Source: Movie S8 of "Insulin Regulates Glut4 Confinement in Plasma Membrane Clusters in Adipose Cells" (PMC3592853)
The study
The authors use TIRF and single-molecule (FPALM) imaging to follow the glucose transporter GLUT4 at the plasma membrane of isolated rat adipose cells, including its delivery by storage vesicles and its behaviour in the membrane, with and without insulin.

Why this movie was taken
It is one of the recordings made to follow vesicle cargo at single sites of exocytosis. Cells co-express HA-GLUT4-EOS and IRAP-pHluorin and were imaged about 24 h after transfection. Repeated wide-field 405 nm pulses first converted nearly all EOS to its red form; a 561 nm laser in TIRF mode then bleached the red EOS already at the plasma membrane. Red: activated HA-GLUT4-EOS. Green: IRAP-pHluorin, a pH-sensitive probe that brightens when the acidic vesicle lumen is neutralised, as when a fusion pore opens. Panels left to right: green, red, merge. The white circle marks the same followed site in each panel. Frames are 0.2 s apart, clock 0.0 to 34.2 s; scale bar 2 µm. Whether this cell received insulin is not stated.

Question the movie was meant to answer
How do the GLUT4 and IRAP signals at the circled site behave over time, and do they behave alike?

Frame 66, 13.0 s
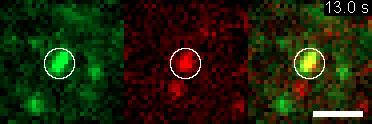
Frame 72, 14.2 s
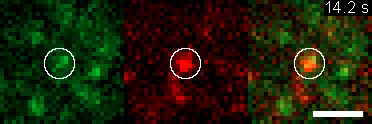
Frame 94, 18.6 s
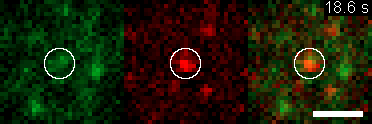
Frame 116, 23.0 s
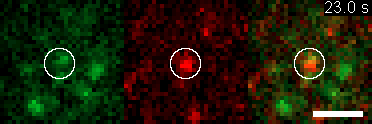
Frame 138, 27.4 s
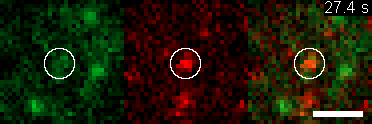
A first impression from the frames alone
After one pore opening, most IRAP is lost while GLUT4 stays in place. Seen: IRAP-pHluorin jumps at 13.0 s and has lost about two thirds or more by 14.2 s. GLUT4 stays compact at the same place through 34.2 s. Known: fusion with GLUT4 kept at the site has been reported in fat cells, and pHluorin dims either when cargo leaves or when the lumen reacidifies. Inference: the site may sort its cargo, letting most IRAP escape while holding GLUT4 with a minority of IRAP. The lasting IRAP remainder argues against a fully reacidified vesicle. Incomplete reacidification, or several vesicles under one blurred spot, remain open. This is the movie's central event, so the unusual part is the separation of two cargoes from what looks like one compartment.

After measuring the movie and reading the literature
IRAP flash fades while nearby GLUT4 stays put
In the one fusion event that this movie shows, most of the IRAP signal vanishes within about a second while the GLUT4 spot barely changes, as the paper itself reports; a little IRAP signal stays nearby, and the movie cannot show whether both proteins were in the same vesicle.

What this movie cannot test comes first: it cannot show that the GLUT4 and IRAP signals share a vesicle, or tell IRAP escape from reacidification. That needs acid and ammonium pulses, swapped tags and unclipped data from many events. Everything below is one event in one cell.

The observation is there. IRAP-pHluorin jumps at 13.0 s, stays clipped for four frames, and by 14.2 s has lost about 70% or more of its rise. About 19% remains at 16-24 s and 14% at the end, as upper limits. GLUT4 stays in place and does not widen; it loses 9% across the fusion, within ordinary fluctuation, and 18% by the end.

The mechanism is open. GLUT4 was present for more than 10 s before and shows no response to the opening, so retention is read from an absence of change. In Movie S7 red more than doubles after opening. There red also outlasts green by about 9 s before dispersing, so persistence soon after a flash does not itself mark retention. The IRAP halo in S8 is about three standard deviations in one frame, with similar flicker elsewhere; S7 shows a plain one. The last drop of the flash is too fast for diffusion at the paper's coefficients. The remaining IRAP is offset by 0.2 um, becomes patchy, and appears as a neighbouring IRAP spot vanishes. Of 112 other positions none gained as much signal, but one lost more.

The paper presents this very event as fusion-with-retention and says IRAP was released completely. Only the small remainder differs; its 1 um averaging circle largely hides it.

One unplanned result limits the evidence. Red frames 1-7 are exact copies of frames 169, 29, 26, 27, 31, 38 and 41; green has none. By eye these are the seven red panels of Figure 6b, in order. The legend calls them frames just before and after fusion at 200 ms; by the movie's clock six are from 5-8 s and one from near 34 s, while the flash is at 13 s. If seven frames were added at the front, red and green could be offset by 1.4 s. Red is steady over that span, so its persistence survives, but frame-level synchrony is unproven. Nothing here says how the copies arose, and repeats in S5 and S6 were not followed up.

Verdict: real, already the paper's claim, mechanism undecided.

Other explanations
1. Red belongs to a docked vesicle or endosome that did not fuse, under the same blurred spot as a different IRAP vesicle. About 25%. For: red was present for more than 10 s before and did not respond. Against: close overlap, though the authors chose the event.
2. Transient opening, then resealing with reacidification, or withdrawal; both cargoes largely kept. About 25%. For: sudden second drop without halo; GLUT4 unchanged; a remainder could be incomplete reacidification. Against: weak halo in frame 70; 0.2 s is fast for proton pumping (general knowledge), and red does not withdraw.
3. Two vesicles or sub-compartments opening together: flash elongated in frame 66, south-west dims at frame 70, north-east at frame 72. Compatible with any of the above, so given no separate share.
4. For the residual alone: a relocated neighbour. A spot at (16.5, 12), contrast about 65 before, is gone from frame 70, and one of about 75 appears at (14.3, 16). About 35%; flash light covers that spot in frames 66-69, so its exact time of loss is unknown.
5. Artefact undoing the main observation. About 5%. Drift: reference spots move at most about 0.6 px. Green bleaching: reference spots change little (one falls about 20%, another is steady). The seven copied red frames lie at the start, away from the flash, but the red-green time offset cannot be certified.

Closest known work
Nearest: PMC3592853 (the source, opened): same event, same reading; it claims complete IRAP release. What is left as new is only a small, patchy IRAP signal near the site after one event, with origin unknown.
PMC10600063 (opened, passages): review; 95% of basal fusions retain GLUT4; another study's ~15% were 'fusion-with-retention or kiss-and-run'; it notes, for one method, that GLUT4 in the membrane cannot be told from GLUT4 in adjacent vesicles. Same phenomenon; the passages read give no paired IRAP result.
PMC9708847 (opened, passages): summarises fusion-with-release and fusion-with-retention from Stenkula 2010, which the search did not return and which was not read.
PMC4452347, PMC3423385, PMC9499313: search openings only, not opened; fusion events with other probes. The literature search is thus limited.

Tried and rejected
Drift: reference spots move at most about 0.6 px. Red step at fusion: none beyond ordinary window steps. Clear IRAP halo: about 3 sd in one frame, nearly matched by flicker in frames 82 and 64. Channel time offset from shared flicker: no clear peak. Which copy of each repeated red frame is native, from likeness to neighbours: inconclusive; neighbour correlations are near 0.1 everywhere. Late single-spot fits of residual IRAP: failed. Green panels of Fig. 6b against exact movie frames: by eye only. Repeats elsewhere: none in S7; a coarse test found zero-difference pairs in channel 1 of S5 and S6, not followed up, so exact repeats may not be peculiar to S8.

